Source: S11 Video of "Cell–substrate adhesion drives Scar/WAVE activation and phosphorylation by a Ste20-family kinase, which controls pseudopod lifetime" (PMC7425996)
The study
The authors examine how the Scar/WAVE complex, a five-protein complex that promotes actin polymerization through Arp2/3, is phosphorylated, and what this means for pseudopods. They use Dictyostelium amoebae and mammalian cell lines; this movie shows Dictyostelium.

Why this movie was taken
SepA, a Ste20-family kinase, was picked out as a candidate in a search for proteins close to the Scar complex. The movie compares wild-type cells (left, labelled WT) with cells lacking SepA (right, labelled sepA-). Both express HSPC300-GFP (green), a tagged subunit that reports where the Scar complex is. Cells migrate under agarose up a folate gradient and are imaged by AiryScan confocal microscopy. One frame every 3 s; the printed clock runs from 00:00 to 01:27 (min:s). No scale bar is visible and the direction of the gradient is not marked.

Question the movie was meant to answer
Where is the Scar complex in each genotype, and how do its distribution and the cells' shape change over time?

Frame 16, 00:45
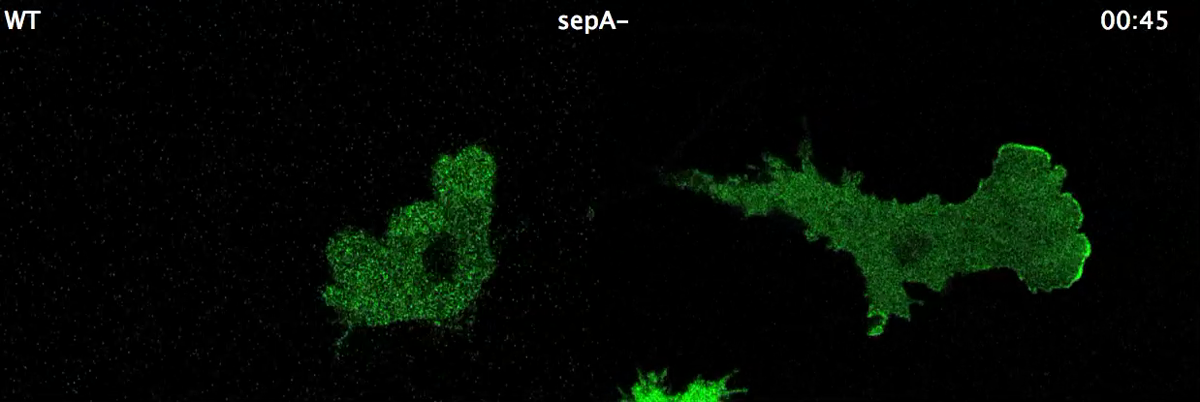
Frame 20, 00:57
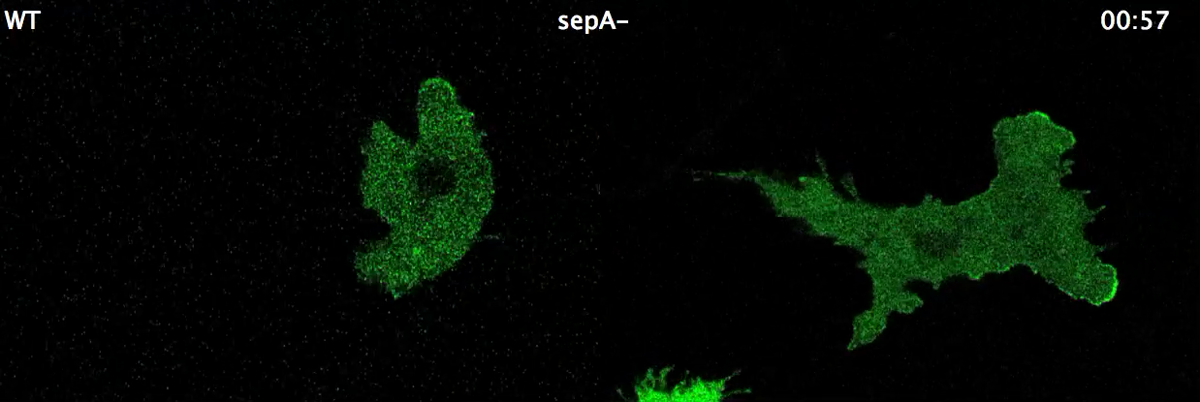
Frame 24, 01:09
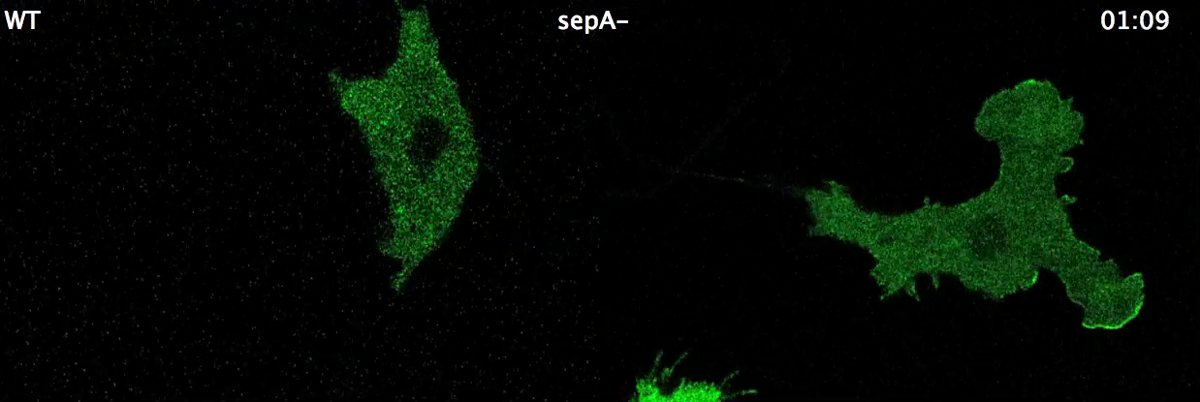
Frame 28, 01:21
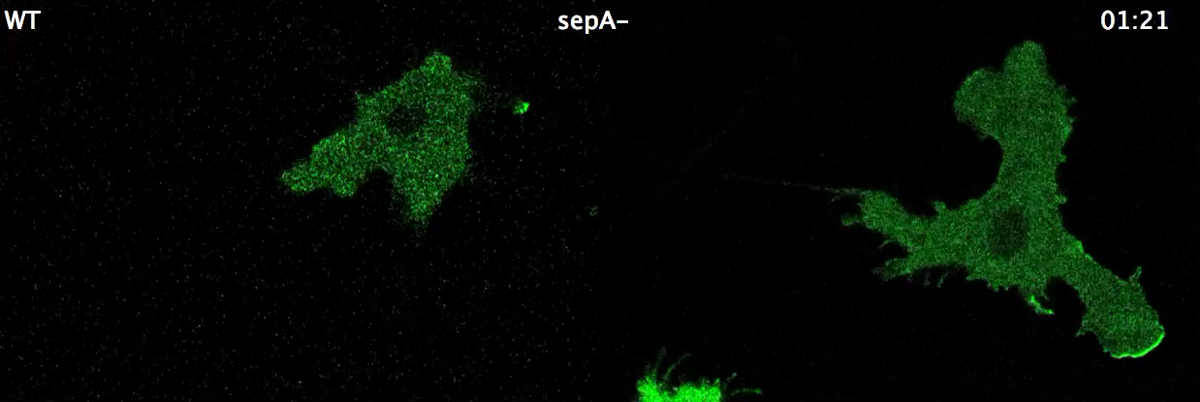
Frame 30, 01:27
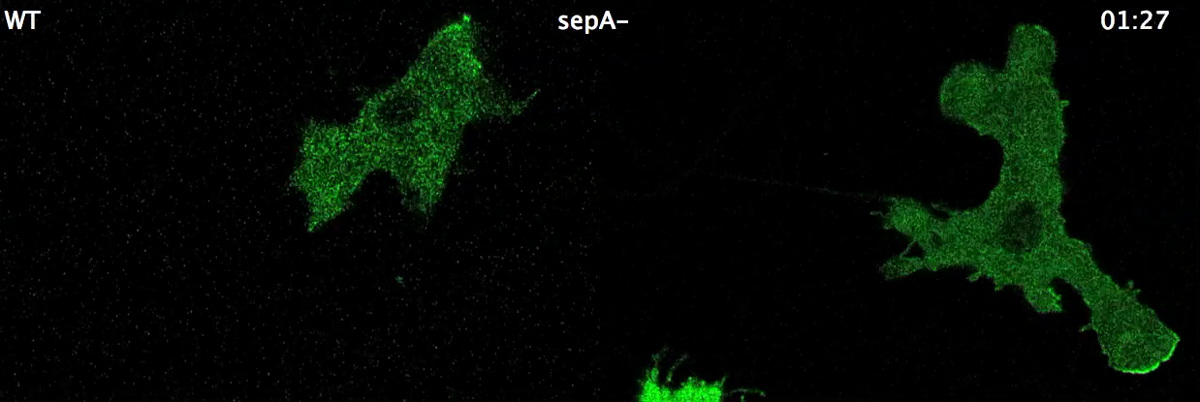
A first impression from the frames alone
A lobe without a clear Scar cap keeps advancing faster than the neighbouring lobe that had just carried Scar. At 01:15 the weaker front has its rim mainly on one shoulder. From 01:18 it divides, and the lobe with little visible rim pushes forward to 01:27 while the shoulder that carried Scar moves less. This is finer than the front-level mismatch already noted: Scar position and extension are separated even within one front. Inference: pressure, cytoplasmic inflow squeezed from the contracting rear, residual actin assembly, or another activator such as WASP could drive it. Scar above or below the focal plane is a simpler alternative.

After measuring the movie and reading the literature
One pseudopod tip advances while its cap fades
In one mutant amoeba, one protrusion kept moving forward for about nine seconds after the bright Scar/WAVE cap at its tip faded, but its slower neighbour lost its cap at the same time and also kept moving, most fading caps in the cells measured went with slowing, and the focal plane could explain part of the fading.

What cannot be tested comes first. There is one sepA- cell, in one focal plane, without an actin, myosin or WASP marker. Why its edge keeps moving, and whether losing SepA matters, is not shown by this movie.

A Dictyostelium pseudopod normally carries a thin cap of Scar complex at its advancing edge. The reader noticed one lobe advancing without a cap and outrunning a neighbour that had just been bright. The pixels support the first half. The front divides at 01:18, and the apex rim falls from 1.84 times the interior in frame 25 to about 1.0 in frames 28 and 29, then partly recovers (images). The tip moves about 9 pixels per frame meanwhile, no slower than before.

The contrast with the neighbour fails. The apex had been the brighter of the two in frame 25. The shoulder lost its rim over the same frames and did not slow. The apex was already about 1.2 times faster before the split, and the lower front, still capped, sped up by a similar factor.

I then asked what happens generally when a cap fades on an advancing front, in eight cells from three movies including this one. The edge continued to advance in 19 of 59 fades, and had stopped or retracted in 27. Cap loss therefore usually goes with slowing. Continuation followed 5 of 9 fades in the sepA- cell, 0 of 3 in its wild-type partner, and 8 of 21 in all three wild-type-Scar cells. Four of the five sepA- cases lie on the same front. These numbers neither show nor exclude a genotype effect.

Focus remains a serious rival. Edges of both lobes soften as the cap fades, while the lower front stays sharp. Yet edges soften at 47 of 59 fades in general, so softening alone does not prove defocus. A bleb is less likely, because published blebs are abrupt and this lobe moves steadily at the capped front's speed.

The source paper reports longer-lived patches and pseudopods in sepA- but not this event; its printed strip ends earlier. A study of Ras-GTP patches in confined Dictyostelium describes patches vanishing and returning in maintained pseudopods while protrusion is smoother than the signal. What is left as new is one example seen with the Scar complex itself.

I conclude, with modest confidence, that this is a minority case of known patch come-and-go, possibly exaggerated by focus.

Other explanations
1. Focal plane (~35%): lobes round or tilt and the cap lies outside the section. For: both rims vanish together with softer edges, not at the lower front; the apex softens more than this cell's average fade. Against: softening accompanies 47 of 59 fades in 8 cells, as an uncapped edge would; interior GFP changes much less than the rim. Cannot be tested without z-stacks.
2. Bleb or cytoplasmic inflow (~15%). For: rounded lobe with a neck; since cap loss usually goes with slowing, an edge that continues needs some drive; apex, shoulder and lower front all speed up ~1.15-1.2-fold together. Against: published blebs are abrupt (PMC7007555); here 7-12 px/frame, like the capped lower front (8-10). Untested: no myosin or actin marker.
3. WASP or another activator (~5%). Not imaged. PMC5800805 says WASP does not contribute to pseudopods in normal cells and substitutes when Scar is lost.
A sepA--specific effect is undetermined, not refuted: 5 of 9 fades continue in the one sepA- cell against 8 of 21 in three wild-type-Scar cells, while Scar-poor advancing stretches are rarer in sepA- than in S11 WT (26 of 87 against 41 of 60). One sepA- cell, non-independent events.

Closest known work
Nearest: PMC3127810 (passages opened). Ras-GTP patches in confined Dictyostelium appear, vanish and reappear in maintained pseudopods; tip splitting follows patch dynamics; protrusion need not follow the come-and-go. Left as new: only that the reporter is the Scar complex itself, in one sepA- cell.
PMC7425996 (source, opened): lifetimes per genotype, no frame-level comparison of Scar and extension found.
PMC5800805 (passages opened): blebs lack enriched Arp2/3 or formins; WASP substitutes for lost Scar.
PMC7007555 (passages opened): blebs rounded and abrupt, pseudopods steady.
PMC7725310, PMC7877599 (search results only, not opened): pseudopod start/stop and memory.

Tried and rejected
Tip measure saturated at the crop top and WT segmentation lost the cell; both fixed in checks. Pointwise rim-advance correlation: -0.08 WT, -0.23 sepA-, confounded by bright retracting tails. In sepA- the rim measure detects caps (median 1.65 at 9-14 px advance, 1.05 still edge); in S11 WT it hardly does (1.01), so WT counts are weak. Scar-poor stretch counts include tail and filopod jitter. S5 Scar- null: only 2 advancing stretches. Dropped: 'most Scar-poor stretches had a recent cap' as strong support, since still edges do so in 382 of 676; 'edge softening means defocus', since 47 of 59 fades soften; 'no excess over WT', now undetermined. One-frame fade test: 7 of 21 continue, and it misses the target event. Fade thresholds differ by movie (5, 3, 4 px per frame), and frame intervals too (3 s S11 and S5, 2 s S8), so group counts are only roughly comparable.

